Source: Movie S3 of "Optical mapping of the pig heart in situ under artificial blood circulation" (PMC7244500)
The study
The authors adapt optical mapping, which films the heart's electrical activity with a voltage-sensitive fluorescent dye, to the exposed heart of anaesthetised open-chest pigs. Here a bypass machine circulates the blood, and blebbistatin is given with the dye to suppress contraction.

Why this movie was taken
It is one of a series at different pacing periods; here the heart is stimulated every 400 ms. The dye is di-4-ANBDQBS, whose fluorescence changes with membrane voltage. The anterior surface is imaged (right ventricle, anterior interventricular sulcus, left ventricle). Three panels show the same view: left (green), signal under 532 nm excitation; middle (red), signal under 660 nm excitation, which reaches deeper into the muscle; right (blue), the ratio of the two. Colours are display colours. Frames are 2 ms apart; the printed clock runs from 2 to 800 ms. Scale bar 10 mm. The pacing site for this movie is not stated.

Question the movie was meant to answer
How does electrical excitation spread over the heart surface at this pacing period, and how do the two excitation wavelengths and their ratio compare?

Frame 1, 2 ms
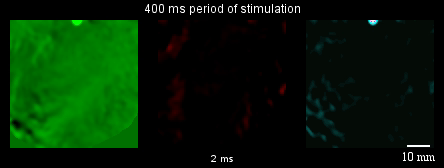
The ventricular muscle is probably electrically at rest here, between paced beats. This is the front of a living pig heart, with right and left ventricles meeting at the anterior interventricular sulcus, its blood circulated by a bypass machine. Each myocyte holds a negative resting potential, largely through potassium channels. When a stimulus brings it to threshold, sodium channels open and depolarise it within milliseconds; calcium entry then sustains a plateau before potassium currents repolarise it. Gap junctions pass current to neighbours, so excitation travels as a wave, generally faster along the fibres than across them. Di-4-ANBDQBS in the membranes reports voltage, while blebbistatin blocks myosin and limits the motion that would distort the signal.

Pacing every 400 ms (150 beats per minute) tests how the wave spreads and recovers at this rate, and whether light reaching deeper into the wall, at 660 nm, reports it differently from 532 nm.

The 660 nm and ratio signals are near their floor, with only faint, disconnected patches that do not match between panels and form no front, so they are probably noise or residual motion. The even 532 nm level probably reflects scaling. The small intense spot at one edge, missing at 660 nm, could be an electrode or artefact; it cannot yet be called excited tissue.

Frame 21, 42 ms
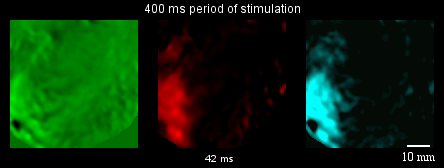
A paced beat has now reached the visible muscle, and excitation is spreading from one edge of the field, probably the right ventricular side in the usual frontal view. The signal first strengthens near the dark spot at about 16 ms. By 42 ms it forms one continuous region over 30 mm long but only about 15 mm deep into the field, while muscle farther across remains unexcited. Into the field the front has moved at roughly 0.4 to 0.6 m/s, near the 0.54 m/s measured in pig right ventricle in sinus rhythm [PMC10488835], so sodium current is probably depolarising each cell in turn through gap junctions. The elongation suggests faster travel along the fibres, although entry from beyond the edge could produce the same shape.

The 660 nm and ratio signals agree on place and timing. The 532 nm signal also brightens clearly in this muscle, but from a high resting level, so the contrast is lower. The dark spot persists at 532 nm and in the ratio but not at 660 nm, so it is probably a surface obstruction or local signal defect, not inexcitable muscle. The earlier edge spot vanished by about 10 ms without launching a wave, making a stimulus marker or artefact likelier.

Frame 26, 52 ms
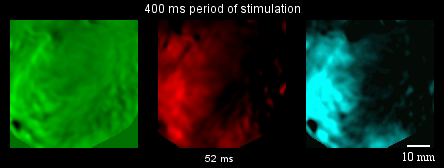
The wave is moving from the probable right ventricular side toward the middle of the heart's front, recruiting resting muscle as it goes. The half-risen edge advances roughly 6 to 9 mm in 10 ms, an apparent 0.6 to 0.9 m/s. That is at or a little above cell-to-cell conduction in pig ventricle, about 0.5 to 0.6 m/s on average [PMC10488835], so spread through gap junctions can explain most of it. Along the early edge the excited region lengthens faster, from about 32 to nearly 50 mm. That could be faster conduction along fibres, or muscle excited partly from below: in pigs, Purkinje cells lie mainly in the middle of the left ventricular wall [PMC6370232].

The lower margin, probably toward the apex, also suggests a second input: from about 46 ms a long band there brightens ahead of the main front, with less excited muscle between the two. It could be a breakthrough from below or a wave arriving from outside the view. The muscle toward the opposite, probably basal, side brightens gradually, as expected when light sums cells activated at different depths. The far side remains unexcited; its fixed spots look like noise.

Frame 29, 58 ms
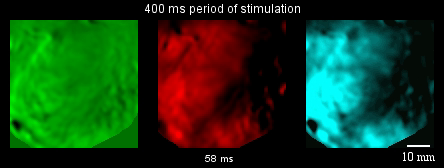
Excitation is now spreading around a lagging patch of muscle rather than crossing the heart as a single line. On the probable basal side, a region over 20 mm wide that was faint at 52 ms brightens broadly. It does so in order, with muscle nearest the early side leading, and the blurred front sweeps across it at an apparent 1.5 to 2 m/s. On the probable apical side, the early band strengthens and lengthens toward the far ventricle, probably the left. Between these two arms, mid-height muscle stays weak at 660 nm and in the ratio, so the arms seem to be closing around cells still at or near rest.

The basal sweep is about three times faster than average conduction in pig right ventricle (0.54 m/s) [PMC10488835]. Deeper cells may therefore be firing first and passing excitation up to the surface. The deeper-reaching 660 nm signal does rise there about 2 ms before the ratio and about 4 ms before 532 nm, which fits, although signal strength, scaling and motion could shift apparent timing.

The central front keeps advancing by roughly 4 to 9 mm in these 6 ms, at an apparent 0.7 to 1.5 m/s, so it has sped up rather than stalled.

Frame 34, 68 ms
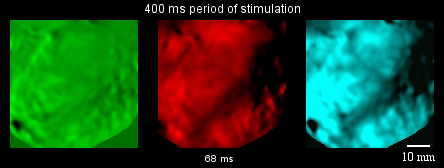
Excitation has now recruited most of the visible muscle, and the lagging patch has shrunk to an oblique band a few millimetres to about 10 mm wide. The basal front finishes crossing its region during these 10 ms, so muscle farther from the early side catches up with muscle that was already bright. A single ventricular myocyte depolarises in a millisecond or two, whereas each patch here takes about 10 ms to rise, so the light probably sums neighbouring cells firing in turn across the surface and at different depths, with some temporal smoothing. The apical arm also extends along the far margin, while muscle on the far basal side still shows no clear signal.

The two excited regions close in from both sides, and the band is dim at 660 nm as well as in the ratio. It may be the last muscle here to fire, but it could instead be the interventricular sulcus, where fat and coronary vessels weaken the signal. If so, the apical arm is probably left ventricle activated separately. Later filling would favour late activation; persistent dimness would favour the sulcus.

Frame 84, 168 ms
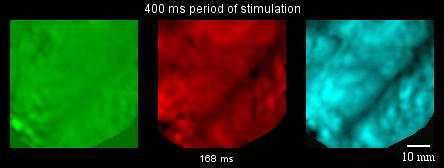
Both sides of the heart's front are now excited, and the muscle is in the plateau of its action potential, beginning to decline. Most of the muscle silent at 68 ms gained signal by about 84 to 102 ms; the most basal margin of the far ventricle was last, half-risen at about 94 ms and creeping up for tens of milliseconds more. The ratio then holds and fades slowly, to about 86% of its peak by 168 ms. In ventricular cells generally, inward calcium current balances potassium efflux during the plateau, then potassium current wins. The modest fade probably reflects early repolarisation, although residual motion could contribute.

The oblique band stays dim and sharpens into a continuous line while muscle on both sides is excited, favouring the interventricular sulcus over late-firing muscle. In the same study's dye-loading recordings, the artery along a matching diagonal branches toward the end where this wave began. If the view is the same, the early muscle is right ventricle near the apex, and the far ventricle is the left.

The 532 nm streaks even out, but its overall level stays raised and falls somewhat faster than 660 nm (about 77% against 90% of peak), so it too reports the plateau, at low contrast. Its dark spot fades, then brightens nearby as 660 nm dims, making motion likelier than the fixed obstruction I proposed.

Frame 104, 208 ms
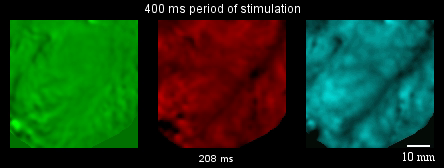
The ventricular muscle is repolarising gradually, with both sides of the probable sulcus losing signal together over these 40 ms. The 660 nm and ratio signals fall nearly everywhere in place, without a dark front sweeping across. The cells are probably moving from late plateau toward faster repolarisation, as calcium current wanes and delayed-rectifier potassium currents grow. The ratio still holds about two thirds of its peak, so many cells are probably still depolarised and refractory.

The early-activated side still contains the brightest muscle, so early firing has not produced obviously earlier recovery. In other ventricular work, later-activated cells often have shorter action potentials, which narrows differences in recovery. Uneven signal strength could also hide a gradient here.

The 532 nm signal falls as well, from about 77% to 56% of its peak, but its high resting level makes this hard to see. Its streaks sharpen, and the 660 nm dark patch near the early edge enlarges. Both suggest residual movement despite blebbistatin, so motion may contribute to local fading, but the broad decline in all three signals fits repolarisation better. The oblique band stays dim, further favouring the sulcus.

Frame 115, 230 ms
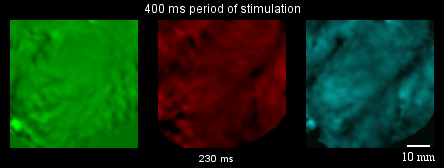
The ventricular muscle has entered faster repolarisation, about 175 ms after the average upstroke across this view. The ratio now loses over a third of its brightness in 22 ms, a steeper fall than before, and 660 nm falls by nearly a third. Delayed-rectifier potassium current is probably dominant, with inward-rectifier current joining as voltage drops. Sodium channels recover from inactivation only as cells approach rest, so muscle still depolarised probably remains refractory.

Recovery looks uneven without forming a clean front. Beyond the probable sulcus, the apical muscle recruited from about 46 ms becomes among the dimmest, while a patch farther along that ventricle stays brighter at 660 nm and in the ratio. That fits recovery roughly following activation order there. The early-activated side, however, still holds strong signal, and its central muscle keeps a larger share of its peak than that apical muscle does, so action potential duration probably differs between regions.

At 532 nm the level also falls, to about a third of its peak rise, while streaks sharpen, suggesting residual motion on top of the voltage change. The bright spot beside the 660 nm dark patch is probably also motion, not prolonged depolarisation.

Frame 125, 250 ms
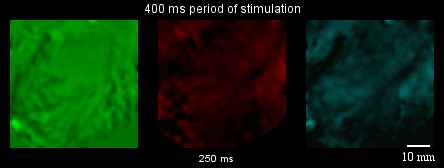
The ventricular muscle is completing much of its repolarisation, with the ratio falling by roughly 60% in 20 ms while 660 nm dims by about half. Inward-rectifier potassium current probably now joins the delayed rectifiers in pulling cells toward rest, letting sodium channels recover.

The apical margin beyond the sulcus reaches the ratio floor first, about 200 ms after it was excited; there the action potential lasts about 180 ms to 80% recovery. Within that ventricle recovery follows activation order, since the patch farther along fired later and is recovering later. Across the sulcus the rule fails: central muscle on the early side fired several milliseconds before the apical muscle but reaches 80% recovery about 15 ms after it, a duration of about 205 ms. Right and left ventricular cells may differ in their repolarising currents, although motion could shift these times.

A dark streak on the basal early side lengthens into a band parallel to the sulcus. A matching line darkens at 532 nm, so it is probably a vessel or fold shifting with residual motion, not a strip repolarising early. The overall 532 nm signal keeps falling with the others, to about a tenth of its peak rise.

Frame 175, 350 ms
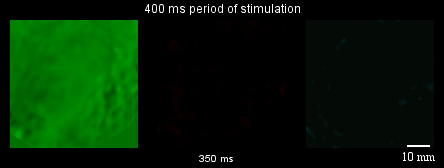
The ventricular muscle has completed repolarisation and is back in electrical diastole. The ratio breaks into fragments by 266 ms, is near its floor across most of the muscle by 284 ms, and is flat by 334 ms. Measured locally from half-rise to 80% recovery, action potentials last roughly 170 to 210 ms, typically near 190 ms. Inward-rectifier potassium current probably now holds the cells at rest. With pacing every 400 ms, well over 100 ms should remain for sodium channels to recover before the next wave.

Muscle at the outer edge of the late-recovering ventricle keeps its 660 nm signal longest. This fits late recovery there, but 660 nm also lingers at other margins after the ratio has faded, so motion or deeper muscle may contribute.

The overall 532 nm level is back at rest by about 280 ms, but its streaks on the far ventricle soften mainly after 300 ms, as expected if weak residual contraction relaxes after repolarisation, when calcium is cleared. The spot near the early edge outlasts its surroundings in the ratio and fades with its 532 nm counterpart, again favouring motion. Faint specks at 350 ms form no front and are probably noise.

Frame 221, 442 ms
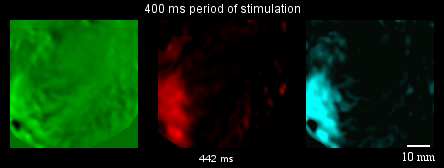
The next paced beat has captured the ventricle, and excitation is again spreading from the same early-activated edge. Muscle there had roughly 140 ms at rest, evidently enough for sodium channels to recover and fire again. The ratio and 660 nm begin rising together beside the dark spot at about 412 ms. They form a clear focus by 426 ms and a region over 30 mm long and about 15 mm deep by 442 ms, nearly matching the first beat 400 ms earlier. That points to a stable 1:1 response at this pacing period, though two beats cannot exclude subtle alternation.

The small edge spot returns near 396 ms, far from where the wave appears and absent at 660 nm, strengthening its reading as a stimulus artefact.

Patchy 660 nm signal and the 532 nm dark spot both build before the wave, so they probably reflect cyclic motion or baseline drift. For the same reason, the faint basal patch cannot yet be called excited.

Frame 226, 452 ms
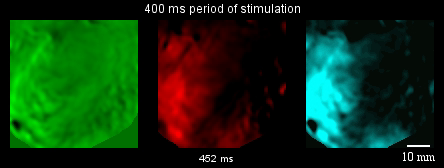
Excitation is recruiting the ventricle by the same route as in the first beat, with new signal in several places. The half-risen front advances roughly 6 to 9 mm into the field in these 10 ms, as at 42 to 52 ms, an apparent 0.6 to 0.9 m/s that conduction through gap junctions can largely explain. Basal muscle on the early side, faint at 442 ms, brightens steadily in the ratio from about 446 ms, and 660 nm rises there too. I can now call that patch excited. The excited region lengthens along the early edge from about 32 to 48 mm, faster than it deepens.

The apical margin also lights from about 446 ms as a long band, almost exactly 400 ms after its first appearance and again with dimmer muscle between it and the main front. That repeat makes noise unlikely and points to a reproducible early input, perhaps a Purkinje-fed breakthrough or a wave from outside the view.

Diffuse 660 nm signal spreads farther ahead than the strong ratio signal, possibly from deeper or laterally scattered light. The muscle between the two arms remains weak, and fixed far-side 660 nm specks are probably not excitation.

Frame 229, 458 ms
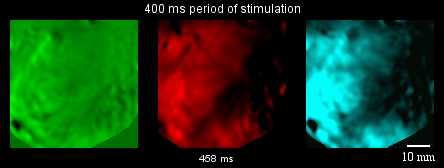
Excitation is now taking in the basal muscle beyond the early side, repeating the first beat's two-armed pattern 400 ms later. In the ratio, a basal region over 20 mm wide brightens within 6 ms, with muscle nearest the early side again leading, while the central front also advances several millimetres. The basal sweep has an apparent speed of 1.5 to 2 m/s, against an average of about 0.5 m/s in pig right ventricle [PMC10488835]. Cell-to-cell conduction along the surface alone is therefore unlikely, and the cells are probably being excited partly from beneath. Deep Purkinje fibres could do this, as could a wave running obliquely up to the surface. The 660 nm signal again rises here about 2 ms before the ratio, as in the first beat, which fits deeper muscle firing first, though differing thresholds could mimic that lead.

The apical arm also strengthens and lengthens along the far ventricle's margin, while muscle near the probable sulcus stays dim and the far basal muscle shows no clear wave. This repeat makes a reproducible activation route likelier than noise. The 532 nm signal has reached about 60% of its full rise, as have the other two, but its high resting level makes the upstroke hard to see.

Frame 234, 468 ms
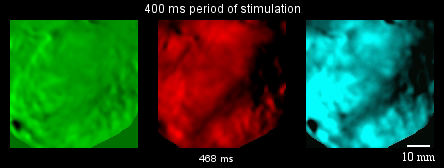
Excitation is now filling the muscle between the two arms, leaving a narrower oblique band and the far basal muscle without clear signal, much as at 68 ms. The lagging muscle on the early side of the probable sulcus brightens progressively toward it: the ratio's blurred edge advances very roughly 5 to 10 mm in 10 ms. That is 0.5 to 1 m/s, reaching down into the usual range for cell-to-cell conduction, so this patch is probably recruited by a wave spreading through gap junctions.

The basal muscle completes its faster, blurred sweep, with the part farthest from the early side now catching up, consistent with cells at different depths joining in turn. Beyond the band, patches of the other ventricle brighten along the far margin in both the ratio and 660 nm, so the apical arm is probably invading it separately.

The dim zone therefore seems to combine late-firing muscle on its flank with a poorly signalling core, probably the sulcus, rather than being one or the other.

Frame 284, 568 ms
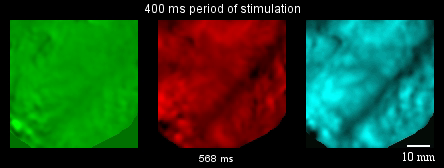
The wave has finished recruiting both ventricles, and the muscle has passed through its plateau into early repolarisation. Most remaining recruitment is over by about 484 to 502 ms. On the far side of the probable sulcus, strong ratio signal rises first toward the apex and then reaches the basal margin, while early-side muscle fills up to the opposite bank. This order supports the apical arm invading that ventricle separately, with the two territories meeting near the sulcus, whose core stays dim throughout.

Calcium current probably holds the cells depolarised for the next tens of milliseconds, as the ratio pattern barely changes. From about 534 ms the brightest muscle on both sides fades in place, as expected if potassium currents begin to win, with timing close to the first beat.

The 532 nm texture again evens out, but its overall level stays raised and is only about a fifth below its first-beat peak at 568 ms, so it still reports the depolarised muscle. Its dark spot near the early edge gives way to a bright one as 660 nm darkens there, so this exchange repeats with each beat and probably reflects residual contraction.

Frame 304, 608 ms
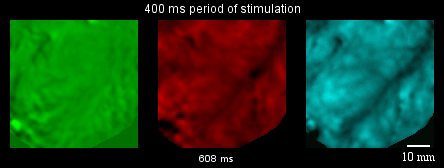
The ventricular muscle is in late plateau and early repolarisation, losing voltage slowly and almost everywhere at once. Over these 40 ms the ratio and 660 nm signals fade steadily in place on both sides of the probable sulcus, with no recovery front and no abrupt drop. Waning calcium current and growing delayed-rectifier potassium current probably drive this. Most cells are probably still depolarised and refractory, since substantial signal remains.

The fade is not quite uniform. Apical muscle just across the sulcus, about as bright as the strongest early-side patch at 568 ms, is now clearly dimmer than it. The early side fired before that apical muscle, so activation order alone does not set this difference; a shorter apical action potential or residual motion could.

The stage matches 208 ms, one pacing period earlier, so I see no obvious alternation in action potential duration. The 532 nm streaks sharpen and the 660 nm dark patch near the early edge enlarges again, supporting residual contraction tied to each beat.

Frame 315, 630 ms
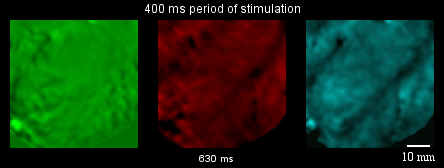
The ventricular muscle has moved from slow decline into faster repolarisation, about 175 ms after this beat's average upstroke, just as it did 400 ms earlier. The ratio loses roughly a third of its brightness in 22 ms and 660 nm dims with it. Delayed-rectifier potassium current probably now outweighs the remaining calcium current, with inward-rectifier current starting to add to it.

The apical muscle just across the probable sulcus fades to near the sulcus's own dimness, while the patch farther along that ventricle holds its signal and approaches the strongest early-side muscle. That contrast within one ventricle fits recovery following the apical arm's path. The early-side patch dims in place but still keeps about half of its peak rise, against about a third in the apical muscle. Signal amplitude alone therefore does not explain its lead at 608 ms, and a longer action potential there is likelier.

The spot near the early edge brightens in the ratio until about 622 ms while everything around it falls, then starts to fade, beside muscle darkening at 660 nm. Repolarising cells should not do this, so it is probably residual contraction. The overall 532 nm level falls along with the recovery, though at low contrast.

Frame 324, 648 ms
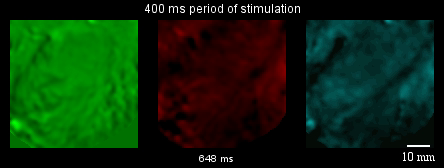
The ventricular muscle is going through the steepest part of its repolarisation, with the ratio falling by very roughly half in 18 ms and 660 nm dimming alongside. Inward-rectifier potassium current probably now reinforces the delayed rectifiers: it passes more outward current as voltage falls, which speeds the return to rest and lets sodium channels recover.

The apical margin again merges with the background first, about 200 ms after it fired. The early-side patch fades to or below the level of the patch across the probable sulcus, whose outer edge keeps the strongest 660 nm signal. This recovery order matches the first beat at nearly the same phase, so I still see no clear alternation.

The basal dark streak again grows steadily into a band parallel to the sulcus, with a matching 532 nm line. Its return supports a vessel or fold moving with each beat, although falling voltage around it may also help expose it.

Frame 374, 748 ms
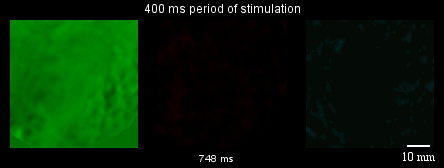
The ventricular muscle has finished its second repolarisation and is back in electrical diastole, probably held at rest by inward-rectifier potassium current. The ratio is fragmented by 664 ms, near its floor across the central muscle by 682 ms and almost flat by 732 ms. Half-recovery falls about 402 to 404 ms after its counterpart, and the upstroke about 401 ms after its own, so action potentials again last roughly 170 to 215 ms locally. Any beat-to-beat change in duration is no more than a few milliseconds, too small to call alternation from two beats.

The outer edge of the ventricle across the probable sulcus again keeps a clear signal at 664 ms, in both 660 nm and the ratio, supporting late recovery there. The early-side margin, however, glows weakly until about 714 ms although its muscle fired first. That signal lies around the moving 532 nm spot and fades as the streaks soften, so it is more likely mechanical relaxation lagging behind voltage than prolonged depolarisation.

The faint, scattered ratio specks at 748 ms form no front and are probably noise or baseline drift.

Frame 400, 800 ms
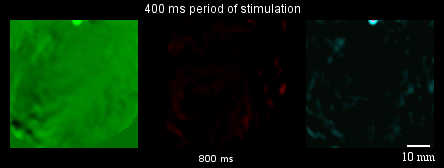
The ventricular muscle stays in electrical diastole through these 52 ms, probably held at rest by inward-rectifier current while its sodium channels finish recovering. The edge spot is absent at 792 ms and back by 800 ms, about one pacing period after its last appearance. That again favours a stimulus artefact: no wave spreads from it, and the two earlier waves emerged elsewhere some 15 ms later. The movie ends before a third response could appear.

The tissue is probably still moving. At 532 nm, mottling on the far ventricle smooths out while streaks sharpen on the basal early side and the dark spot near the early edge deepens. A ratio patch grows where those basal streaks form, so the ratio does not fully cancel motion. The 660 nm flecks also strengthen slowly in place, without a front. Passive filling or slow relaxation could cause this drift.

Across two beats, 660 nm, the ratio and the overall 532 nm level all followed excitation and recovery reproducibly; 532 nm did so at lower contrast, with an earlier fall and more motion-like texture.

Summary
Ventricular myocytes fire through sodium current, hold a plateau with calcium current and repolarise through potassium currents, while gap junctions pass excitation between cells. Those currents are inferred; the dye shows only voltage. Excitation appeared at one edge, probably right ventricle near the apex, by about 16 ms and covered a region over 30 mm long by 42 ms. It then advanced in two arms: basal muscle was swept quickly, mostly between 53 and 69 ms, and an apical band, visible from 46 ms, probably entered the left ventricle separately. Most muscle was excited by 84 to 102 ms, leaving a persistently dim diagonal, probably the interventricular sulcus. The signal faded slowly from about 110 to 130 ms, fell most steeply at about 225 to 250 ms, and the ratio was near its floor by 284 ms. Local action potentials, from half-rise to 80% recovery, lasted roughly 170 to 210 ms. The sequence recurred about 400 ms later. The second cycle is not a copy of the first: its average recovery falls a few milliseconds later and its resting patterns differ. No clear alternation is seen, though two beats cannot exclude a small one.

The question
The movie answers largely. All three signals show excitation entering at one edge (42, 442 ms), spreading in two arms (58 to 68, 458 to 468 ms) and filling both sides of the probable sulcus (168, 568 ms). The ratio has the sharpest contrast; 660 nm typically rises 1 to 2 ms before it and lingers at margins. The 532 nm level follows upstroke, plateau and recovery too, but on a high resting level that hides the change, with stronger moving texture and an earlier fall. The ratio reduces motion effects without removing them, as residual patches at 800 ms show. Apparent speed is about 0.4 to 0.6 m/s near the entry edge and 1.5 to 2 m/s across basal muscle, so the surface pattern is probably not one wave conducting through a flat sheet. The unknown pacing site limits the interpretation, and other pacing periods are needed to show rate dependence.

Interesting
1. Basal muscle over 20 mm wide is swept at an apparent 1.5 to 2 m/s, about three times the average in pig right ventricle [PMC10488835]. There 660 nm rises about 4 ms before 532 nm. It could be excited partly from beneath, perhaps through deep Purkinje fibres, which in pig left ventricle lie mainly in the mid-wall [PMC6370232]. Confidence is moderate, since fast fibre-direction conduction, scaling or depth summation could contribute. Transmural needle electrodes recording alongside the optical map would test it.

2. The left ventricle seems to be invaded from the apex, and its apical margin recovers before its outer edge, with similar durations of about 180 ms. Recovery therefore follows activation order there. Central early-side muscle fires first yet recovers about 15 ms after the apical left muscle, a duration near 205 ms, so the two ventricles may differ intrinsically. Confidence is moderate for the route and low to moderate for the durations, because motion and signal strength vary. Moving the pacing site and measuring local durations with monophasic electrodes would separate these.

3. Near the early edge, 532 nm and 660 nm change in opposite directions, and the spot outlasts surrounding recovery. Some muscle probably still contracts despite blebbistatin, perhaps because of uneven delivery. Confidence is moderate. Tracking surface markers while varying the dose would test it.

